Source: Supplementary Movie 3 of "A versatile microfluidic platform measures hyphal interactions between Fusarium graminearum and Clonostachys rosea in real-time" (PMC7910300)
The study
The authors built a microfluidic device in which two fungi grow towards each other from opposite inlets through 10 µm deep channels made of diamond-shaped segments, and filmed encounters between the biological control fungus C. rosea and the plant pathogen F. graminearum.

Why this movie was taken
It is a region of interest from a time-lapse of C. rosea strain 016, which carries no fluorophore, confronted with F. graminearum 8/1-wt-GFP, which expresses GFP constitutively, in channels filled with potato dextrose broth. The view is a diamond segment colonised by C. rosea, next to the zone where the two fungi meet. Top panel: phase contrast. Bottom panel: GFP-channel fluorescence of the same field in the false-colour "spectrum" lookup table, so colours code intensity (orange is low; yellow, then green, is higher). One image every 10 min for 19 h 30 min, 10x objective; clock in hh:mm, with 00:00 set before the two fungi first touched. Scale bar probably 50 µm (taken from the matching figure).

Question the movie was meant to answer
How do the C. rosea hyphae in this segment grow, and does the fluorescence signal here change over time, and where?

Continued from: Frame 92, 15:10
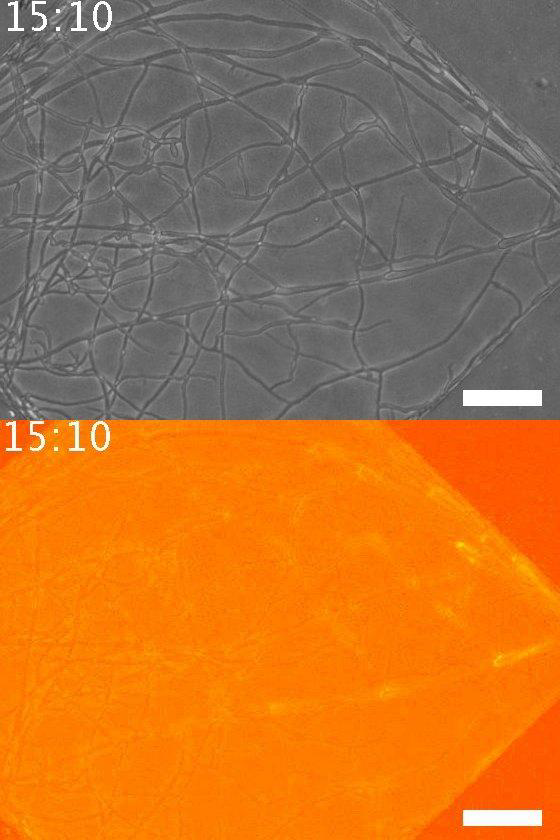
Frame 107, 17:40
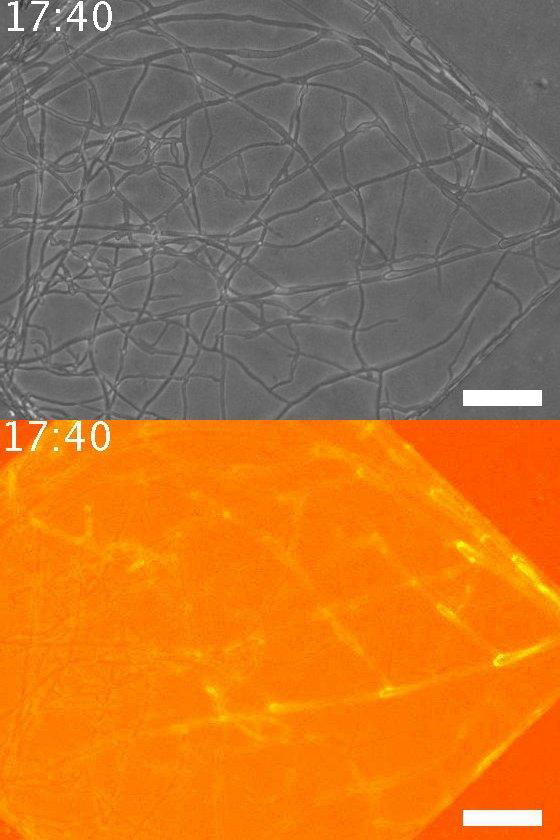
*C. rosea* is gaining fluorescence along connected stretches of older hypha, no longer only in isolated patches. The lower trunk is marked farther from the corner by 15:40–16:00, a hypha along the lower wall that had been dim brightens strongly, and hyphae on the far side emerge from about 16:50. Sites all along the lower trunk climb in step, each halfway to its present level by about 16:00, so the outward spread mostly reflects weaker stretches becoming detectable later, not a front moving through shared cytoplasm. The far side lags by nearly an hour. Some signal outlines phase-bright compartments, consistent with wall, surface or peripheral cytoplasm. *Fusarium* GFP, taken up or deposited, is a leading guess; autofluorescence remains possible. The area outside the channel stays steady, so brighter illumination is unlikely to be the cause.

New growth is no longer uniformly dark. On the far side, a short branch that emerges around 17:00 carries signal almost from the start. The branch rising from the lower trunk behaves differently: it reaches the trunk above by about 16:20, at roughly 0.2 µm/min, and stays dim. Below the lower trunk, a short tip emerges in line with the descending branch, so my proposed fusion there may be a crossing, or a new branch.

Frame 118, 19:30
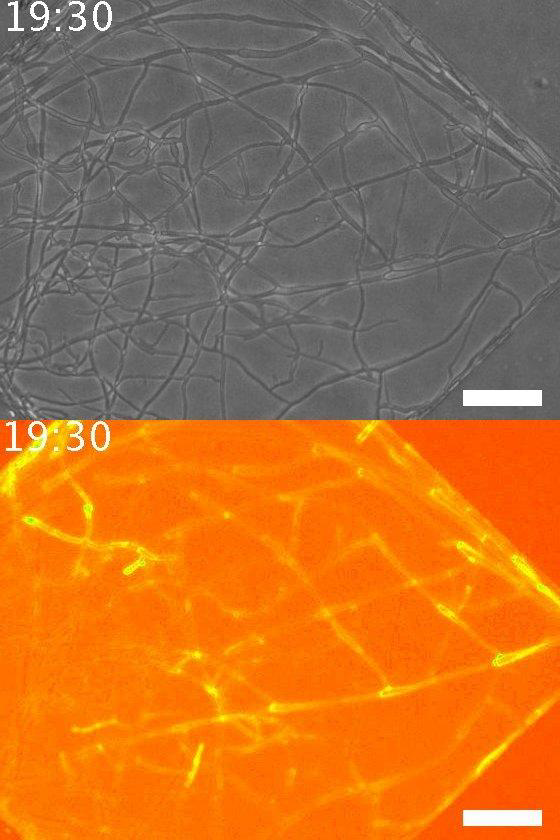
*C. rosea* is loading fluorescence into individual compartments on the side farthest from the corner, while growth nearly stops. Branched hyphae near the far upper wall strengthen throughout. A short stretch below the lower trunk lights up from about 18:00–18:20, and another on the far side from about 18:50, becoming strong by 19:30, when the far wall bundle also brightens sharply.

The abrupt ends of some stretches suggest septa confine the signal, probably with plugged pores; in *Aspergillus*, pores away from the tip are usually plugged (PMC5519613). Several arise with no visible bright path from the corner, so compartments may fill independently. The medium dims toward 19:30 while hyphae brighten, which argues against illumination drift and would fit uptake or binding of *Fusarium* GFP from the broth. Autofluorescence from ageing or stress still cannot be excluded.

Age alone does not decide which hyphae light up. The late far-side stretch includes a branch that only emerged around 18:00 and is bright to its tip by 19:30, and the short branch from about 17:00 becomes one of the brightest structures. Free tips nearer the corner gain only a few micrometres and stay dim. Trunks hold their shape without obvious lysis. Position, or the state of each compartment, seems to matter more than whether a hypha is growing.

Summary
*Clonostachys rosea* fills the segment by tip growth and branching from older hyphae. From 00:00 to 04:00, its laterals close gaps at up to 0.5–1 µm/min and make mostly crossings, with a few possible fusions. Growth then becomes slower and uneven, with pauses around 08:40 and 11:30, renewed branching near the corner around 10:30 and 12:40–14:00, and near standstill by 19:30. The trunks hold their positions without obvious lysis, although some compartments turn phase-bright or pale, one of them between 04:00 and 05:00.

The GFP channel stays at baseline until about 03:00, when the broth begins to brighten. Patches appear by about 05:00 in the wall bundle and older trunks near the corner, peak near 08:00, fade by 11:30, partly recover by 14:00 and strengthen from 14:50. Signal then rises in step along the lower trunk, reaches far-side compartments later, and is strongest at 19:30. Tips near the corner stay dim, but two young branches on the far side light up. Uptake or surface binding of *Fusarium* GFP could explain this, as could autofluorescence from ageing or stressed compartments.

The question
The movie answers this partly. Growth is clear: 00:00, 04:00 and 08:40 show a sparse network thickening through lateral branching, densest away from the corner, and 19:30 shows the trunks still in place. Fluorescence also clearly changes, and not steadily: hyphae carry none above the broth at 04:00, are patchy near the corner at 08:40, weak at 11:30, and strong in trunks, wall bundles and some far-side compartments at 19:30. It is mostly in older hyphae, with the late far-side branches as exceptions. The movie does not show where the signal comes from. The companion movie shows GFP-bright *Fusarium* entering this segment at about 03:30 from the side farthest from the corner, stopping just outside this view and losing most of its signal between 05:00 and 07:00. That timing fits released GFP as the source but doesn't prove it. There is no *C. rosea*-only control, and 10x images cannot separate cytoplasm from surface.

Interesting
First, the signal fades and returns at the same sites, and the first patches lie on the side away from *Fusarium*. Some compartments may repeatedly gain and lose fluorescent material. I'm confident of the pattern, less so of the cause. Confocal stacks, with *C. rosea* alone and with unlabelled *Fusarium*, would test this.

Second, several bright stretches coincide with pale, altered compartments, and some end abruptly. Vacuolated or damaged compartments, sealed by plugged septa, may collect or make the fluorophore. I'm moderately sure of the association. Young branches that light up on the far side show that age alone isn't the rule. Vacuole, septum and viability dyes, with photobleaching of one compartment, would test it.

Third, the broth brightens about two hours before the hyphal patches become clear, is brightest around 09:20–10:30, partly dims by 13:00 and drops again at the end while hyphae brighten. The area outside the channel shows no such course, so illumination isn't the cause. GFP released by *Fusarium* might dissolve in the broth and then bind to or enter hyphae, but secreted metabolites are an alternative. I'm confident of the time course, less so of the source. Anti-GFP blots of the broth, spectral imaging and adding purified GFP would test it.

